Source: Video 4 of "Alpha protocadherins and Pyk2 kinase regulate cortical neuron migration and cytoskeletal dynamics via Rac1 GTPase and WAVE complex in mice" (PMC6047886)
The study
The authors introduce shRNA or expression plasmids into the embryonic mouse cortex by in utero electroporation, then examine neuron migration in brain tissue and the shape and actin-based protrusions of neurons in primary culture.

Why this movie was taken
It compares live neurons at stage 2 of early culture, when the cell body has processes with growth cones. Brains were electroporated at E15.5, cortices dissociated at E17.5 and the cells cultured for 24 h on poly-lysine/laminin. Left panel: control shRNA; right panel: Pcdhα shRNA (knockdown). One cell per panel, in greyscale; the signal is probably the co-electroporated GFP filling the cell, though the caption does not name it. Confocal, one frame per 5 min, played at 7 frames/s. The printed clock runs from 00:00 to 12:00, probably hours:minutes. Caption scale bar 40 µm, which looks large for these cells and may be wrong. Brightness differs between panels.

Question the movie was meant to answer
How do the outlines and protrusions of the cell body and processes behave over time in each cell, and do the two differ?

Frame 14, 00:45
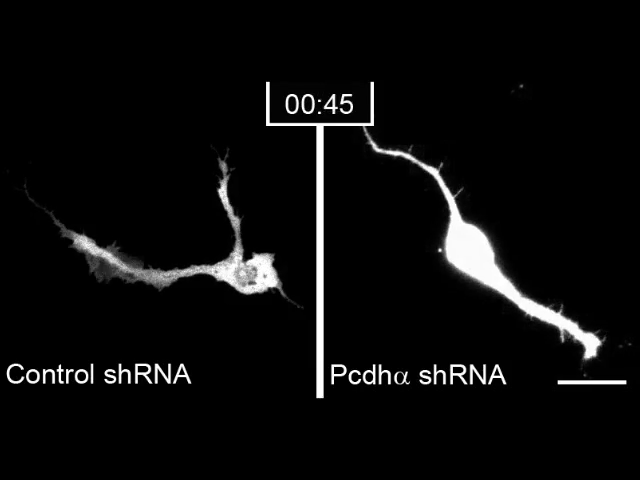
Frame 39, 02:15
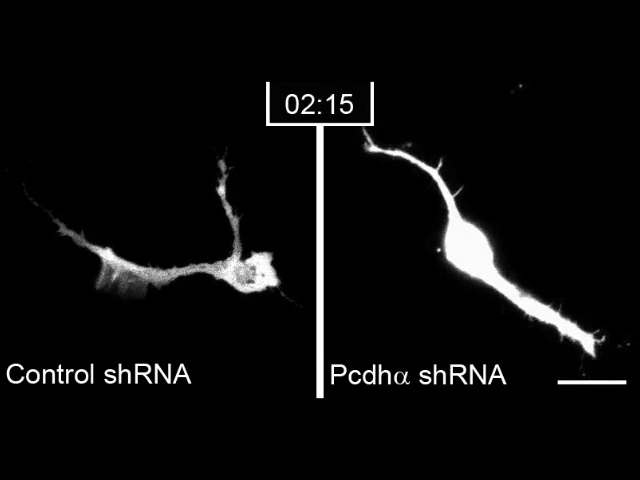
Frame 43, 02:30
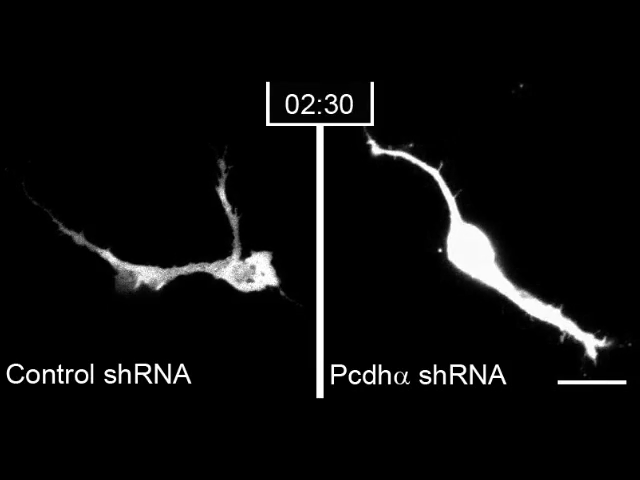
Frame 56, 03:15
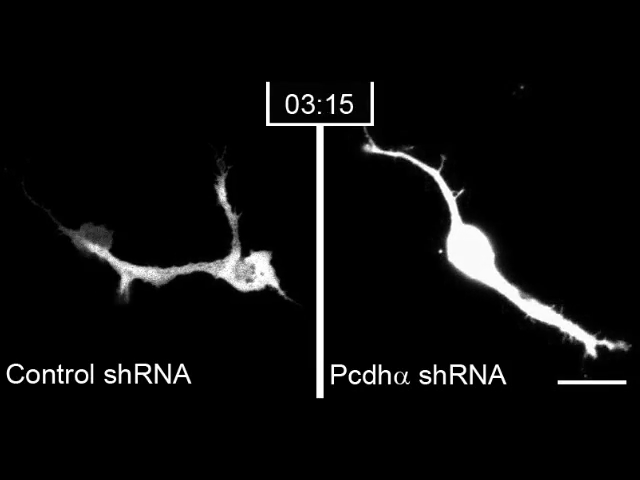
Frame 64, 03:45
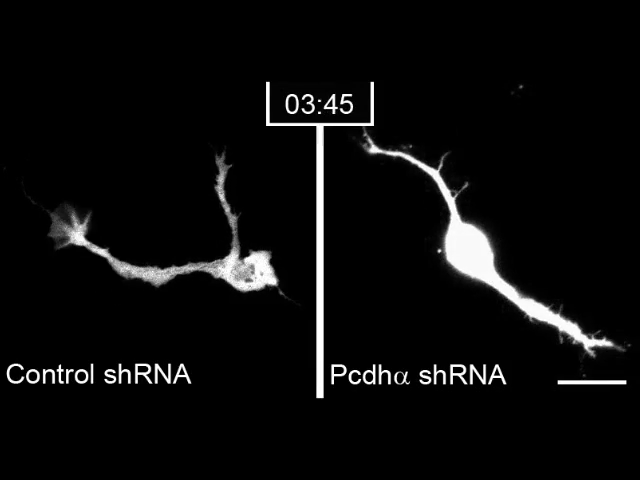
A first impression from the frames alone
Two successive veils collapse into a spike at nearly the same shaft point. Frames: a tapering spike projects from the distal shoulder of the swelling at 01:00, after the first veils. It is absent while a new veil spreads farther out at 01:30, and a similar spike on the same side and at nearly the same point remains at 03:15 after the next cycle. Inference: a long-lived laminin adhesion, a microtubule or septin feature, or a local substrate spot may pin retracting membrane. This would make it a possible branch-initiation site that fails to mature, and it would give an apparently excitable system a fixed spatial memory.

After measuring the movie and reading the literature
Membrane spikes twice at one spot
In one cultured control neuron, two spikes about two hours apart arose from the same point on a process where thin membrane sheets come and go; the point was already a corner of the outline, no branch grew there in the rest of the 12-hour movie, and whether anything holds the membrane there is untested.

The tests that would decide the proposed mechanism cannot be run here: there is no adhesion, microtubule, septin or substrate image, no second neuron with comparable veils, and only one image per 15 minutes. One test that could be run, whether spikes favour corners of the outline, came out against the general claim.

What is seen is sound. On the long process of the single control neuron, spikes at 1:00 and 3:15 share a base at arc 135 px, and the second is still there, thinner, at 3:30. Drift is far too small to matter, and the spikes differ in shape, so they are not copies. The spot just outside the resting edge is empty at 1:30-1:45 and near silent from 3:45 to the end. Nothing there becomes a branch. This is 2 of 6 free-standing spikes on one process; the other four lie elsewhere.

The place was not created by the first spike: a short corner is visible at 0:00, and a vertex at arc 136 appears in the outline before and long after. My first thought was that veils simply retract onto such corners. Measured across all spikes and ribs, that does not hold: 8 of 24 lower-side ridges lie near a vertex against 5.1 expected (p=0.11), with no excess at two other thresholds or on the upper side, and the other free-standing spikes are 5-7 px from any vertex. The vertex itself shifts by 6-8 px at higher thresholds. A stronger corner nearby carries no detected spike.

Is two-at-one-point surprising? Random placement of six spikes gives such a pair in about 9% of trials, without allowing for its being picked afterwards. Ridges do repeat in place more than a jitter null, even without this site (p=0.043), but they are not independent. Fixed protrusion sites also occur on the knockdown cell's upper process, where persistent filopodia and no veils are seen in sampled frames. So a fixed site is ordinary and needs no memory held by collapsing veils.

The source paper pictures the 1 h spike with an arrowhead as lamellipodia, and says veils constantly extend and retract, but does not show the recurrence. The nearest work opened is adhesion maturation under cycling fibroblast lamellipodia. The observation stands; its proposed cause is untested. A real test would image many such neurons every minute or faster with paxillin and tubulin markers and compare spike bases with equally sharp corners lacking adhesions.

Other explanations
1. Coincidence (25%). For: 2 events among 6; 8.7% under random placement, before allowing for the pair having been picked after the fact; corners do not predict spikes generally. Against: the early corner; ridge repetition remains modest without this site (p=0.043).
2. Specialised long-lived site (microtubule, septin, integrin adhesion) or failed branch site (about 8%). For: recurrence and a lasting corner. Against: no marker; patch silent from 3:45 to 12:00, so no branch.
3. Local substrate spot or debris (about 5%). Untestable without transmitted light.
4. Artefact (<2%). Duplicate frames, drift and compression cannot make separate spikes of different shape.
Across all of these, veil residue and a new protrusion cannot be separated at 15-min sampling.

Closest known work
Nearest opened: PMC4167701 (passages): fibroblast filopodial shaft adhesions mature when nearby lamellipodia cycle over them. Same: a lasting site under repeated veils. Differs: integrin imaged, cycles of about a minute, not neurons.
PMC6168249 (passages): in Drosophila dendrites mobile F-actin blobs stall at future branch sites. Same: mobile actin, fixed sites. Differs: branches form, F-actin imaged.
PMC4805541 (passages) and PMC5741660 (passages): growth-cone-like actin waves on hippocampal neurites. Same: mobile veils. Differs: no recurring spike site in the passages read.
PMC5372798: listing only. PMC2845293: tried, not in the open collection.
Left as new: only the description of 2 spikes at one point of one cortical neuron's process.

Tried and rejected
'Veils generally collapse onto outline corners': rejected, 8 of 24 lower and 3 of 24 upper ridges near a vertex, neither beyond the null. 'Only two strong vertices': wrong, there is a third early at arc 58, and positions depend on threshold. Strong upper-side clustering (34 pairs): inflated by a spur; 9 against 3.1 without it, p=0.007. Knockdown lower process: zero ridges, but spurs are visible there in the supplied frames, so the detector failed and this is not a negative. Drift and repeated frames as causes: excluded. Branch site: silent to the end. Micrometres not used: movie and figure scale bars disagree.

